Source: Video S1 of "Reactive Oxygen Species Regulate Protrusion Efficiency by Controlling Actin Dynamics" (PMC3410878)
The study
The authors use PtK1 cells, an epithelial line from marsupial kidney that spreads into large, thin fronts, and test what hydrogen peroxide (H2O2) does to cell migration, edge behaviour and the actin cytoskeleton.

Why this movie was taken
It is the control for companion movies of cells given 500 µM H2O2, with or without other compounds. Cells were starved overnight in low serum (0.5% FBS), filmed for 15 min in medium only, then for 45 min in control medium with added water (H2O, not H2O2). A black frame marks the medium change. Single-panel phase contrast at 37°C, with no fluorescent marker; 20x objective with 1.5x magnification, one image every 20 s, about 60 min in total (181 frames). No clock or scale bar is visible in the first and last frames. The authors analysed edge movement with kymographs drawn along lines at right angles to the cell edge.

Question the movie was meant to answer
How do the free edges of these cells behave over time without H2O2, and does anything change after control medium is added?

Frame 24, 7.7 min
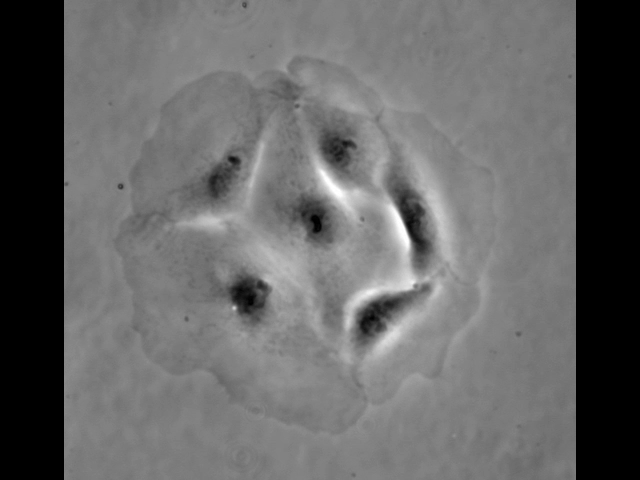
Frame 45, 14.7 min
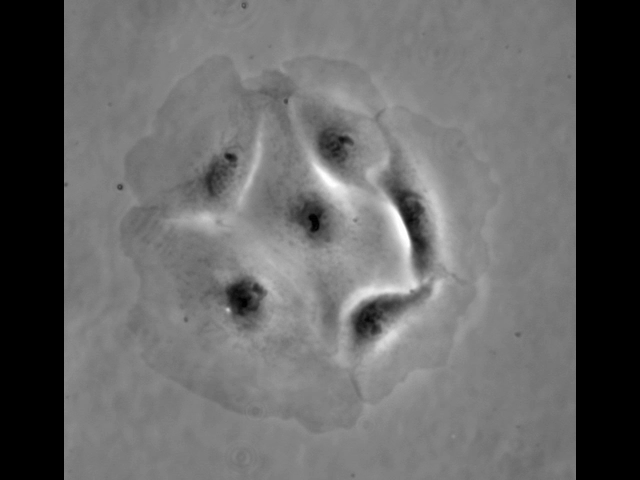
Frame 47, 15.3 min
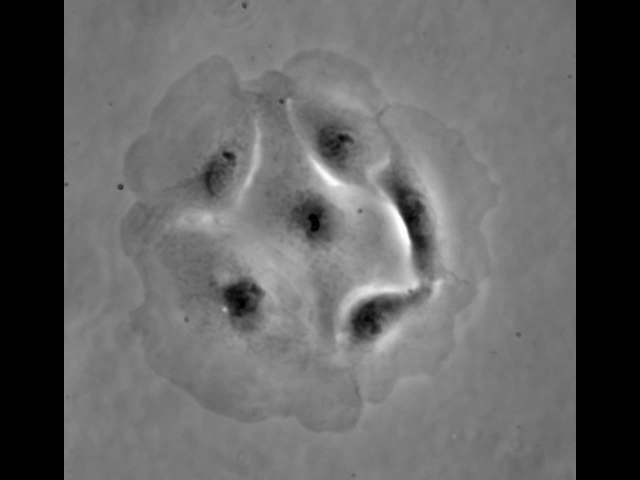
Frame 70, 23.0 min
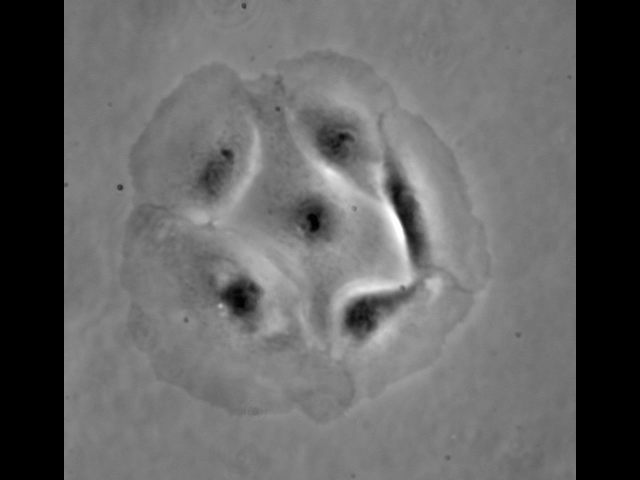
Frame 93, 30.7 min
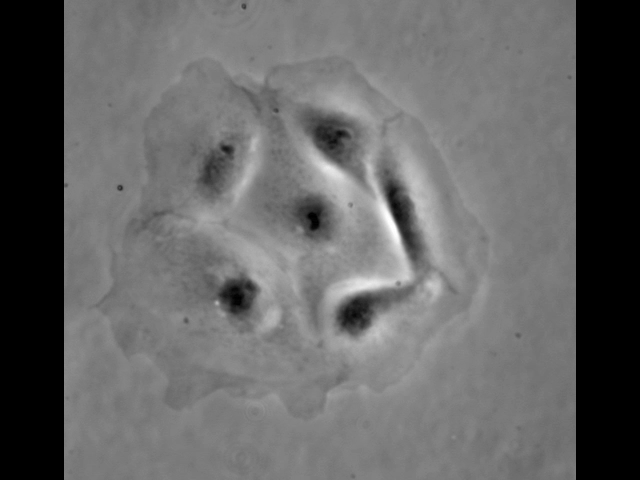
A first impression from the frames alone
Shared advance then broad retraction after a water-only medium exchange. Seen: several cells' fronts advance together until about 18 min, then most of the rim withdraws until about 28 min. Before the exchange, neighbouring stretches were mostly out of step. Known: flow, fresh medium, temperature and small osmotic changes can each alter actin assembly and contraction. Inference: handling may synchronise edges for about 10 min and then tip them into retraction. That matters because the treated cells in the companion movies undergo the same kind of exchange. One island cannot exclude coincidence.

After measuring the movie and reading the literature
Cell edges retract together after a medium change
After a control change of medium, most of the free rim of one small island of kidney cells finished a patchy advance and then pulled back for about ten minutes; of four islands filmed through a medium change, two reverse clearly at the change, one is unclear and one does not.

The tests that would show a cause were not possible: no island was filmed without an exchange, with its own medium returned, or with the exchange at another time. What follows is a timing association, clear in 2 of 4 islands, only one of which received water alone.

An island of PtK1 cells is a small epithelial sheet whose outer cells push thin lamellae over the glass, and neighbouring stretches normally advance and withdraw on their own schedules. In the control movie the island spreads by about 6%, levels off before the black frame, rises another 3% to a peak at 17-18 min, and then loses about 9.5%, mostly by 28 min. The retraction is broad: 40 of 60 edge positions move in and 8 move out, and 5 of 6 sectors withdraw; the left side of the large cell advances. The advance before it is patchy, clear in 3 of 6 sectors. Drift and splicing are excluded. About 2.5 min may be hidden by the black frame.

Is the reversal tied to the exchange? In the control and H2O2 islands the sharpest change from growth to loss in the whole film falls at the exchange, even with all movement across the black frame deleted. The other two islands speak against a general rule. With peroxide and UO126, the rim withdraws after the exchange, but the sharpest reversal comes before it and the largest fall starts some 11 min later. With peroxide and pyruvate nothing happens at the exchange, and a 5% loss comes later without one. Column peaks in the control movie are no commoner at the exchange than at the best other time once the gap is removed (18 against 18), and correlation between sectors is modest, 0.26.

The best reading, at about 40%, is that the second exchange ended spreading and set off retraction. Close rivals are the end of a response to the first medium addition, since the first 15 min also begin with added medium, and chance alignment of spontaneous cycles. Flow, serum, temperature and osmolarity are untested.

The paper does not discuss the event, though Fig 1G contains local pieces: control trace b dips after the line, and H2O2 traces d and f peak at it. Figures 6 and S1-S3 add nothing on it. The nearest opened paper reports synchronous protrusion and contraction in starved epithelial cells given EGF. What is left as new is one island doing this around a water-only exchange. It is a useful caution about the first 15 min after treatment, and it does not undo the later regrowth under H2O2.

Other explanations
1. End of a response to the first medium addition (about 25%). Methods: culture medium with 0.5% FBS was added for the first 15 min. Main, S2 and S6 spread 7-9% in that period and S3, pretreated in the same pyruvate medium, does not. The S6 reversal before its exchange fits this. Against: it needs the turnover to fall at the exchange by chance in main and S2. The fixed 15-min schedule cannot separate it.
2. Coincidence of spontaneous cycles (about 25%). For: S3 loses about 5% near frames 129-157 with no exchange; S2 loses 6.5% late, from frame 143; single columns cycle with similar height. Against: the falls at the exchange in main and S2 are the largest in their movies, by six and two times.
3. Artefact of drift, focus, hidden time or tracking (about 10%). Hidden time can explain the step at frame 47 and some column-level peak counts (main 24 to 18, S3 29 to 23 when the gap is removed), but not the filmed 9% fall. Sharpness drops about 8% at frame 47 and recovers slowly.
4. H2O2 as cause of the S2 fall: possible, not testable here; impossible in main.

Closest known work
PMC4432390, opened at selected passages, is nearest: starved MCF10A epithelial cells given EGF protrude and contract in synchrony, ascribed to starvation. Same: starved epithelium, addition of medium, shared advance and contraction. Different: EGF is the trigger and medium alone is their unstimulated comparison. Left as new: one PtK1 island doing this round a water-only exchange.
PMC4766498, opened at selected passages: PDGF or Y-27632 pulses and washout align protrusion and retraction in fibroblasts. Different: active agents, controlled flow.
PMC3410878, the source, opened: local kymographs in Fig 1G only.
PMC3914813 and PMC8942371, listed by search and not opened: protrusion-retraction cycles. Searches on exchange, osmotic swelling and shear found no water-only case; titles and abstracts of an open subset are a limited search.

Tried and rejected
A raw-intensity tracker jumped to nuclear halos. The first contour tracker lagged after frame 80 and stuck to a speck; replaced. The contour tracker failed on S2 (39% forward/backward agreement) and was poor on S6 (60%), so its numbers are not used; stage shift was registered and kymographs tracked. A check printed nothing and was rerun. The S6 step at its exchange is partly a track switch, so it is not an advance; removing it takes away the time-locking of S6, and I withdrew S6 as a repeat. Counting column peaks first favoured the exchange in all 4 movies, but held only in S2 once the black-frame step was removed and bad columns considered (main 18 v 18, or 16 v 15; S3 23 v 27; S6 21 v 21; S2 29 v 21). Splicing and drift rejected.

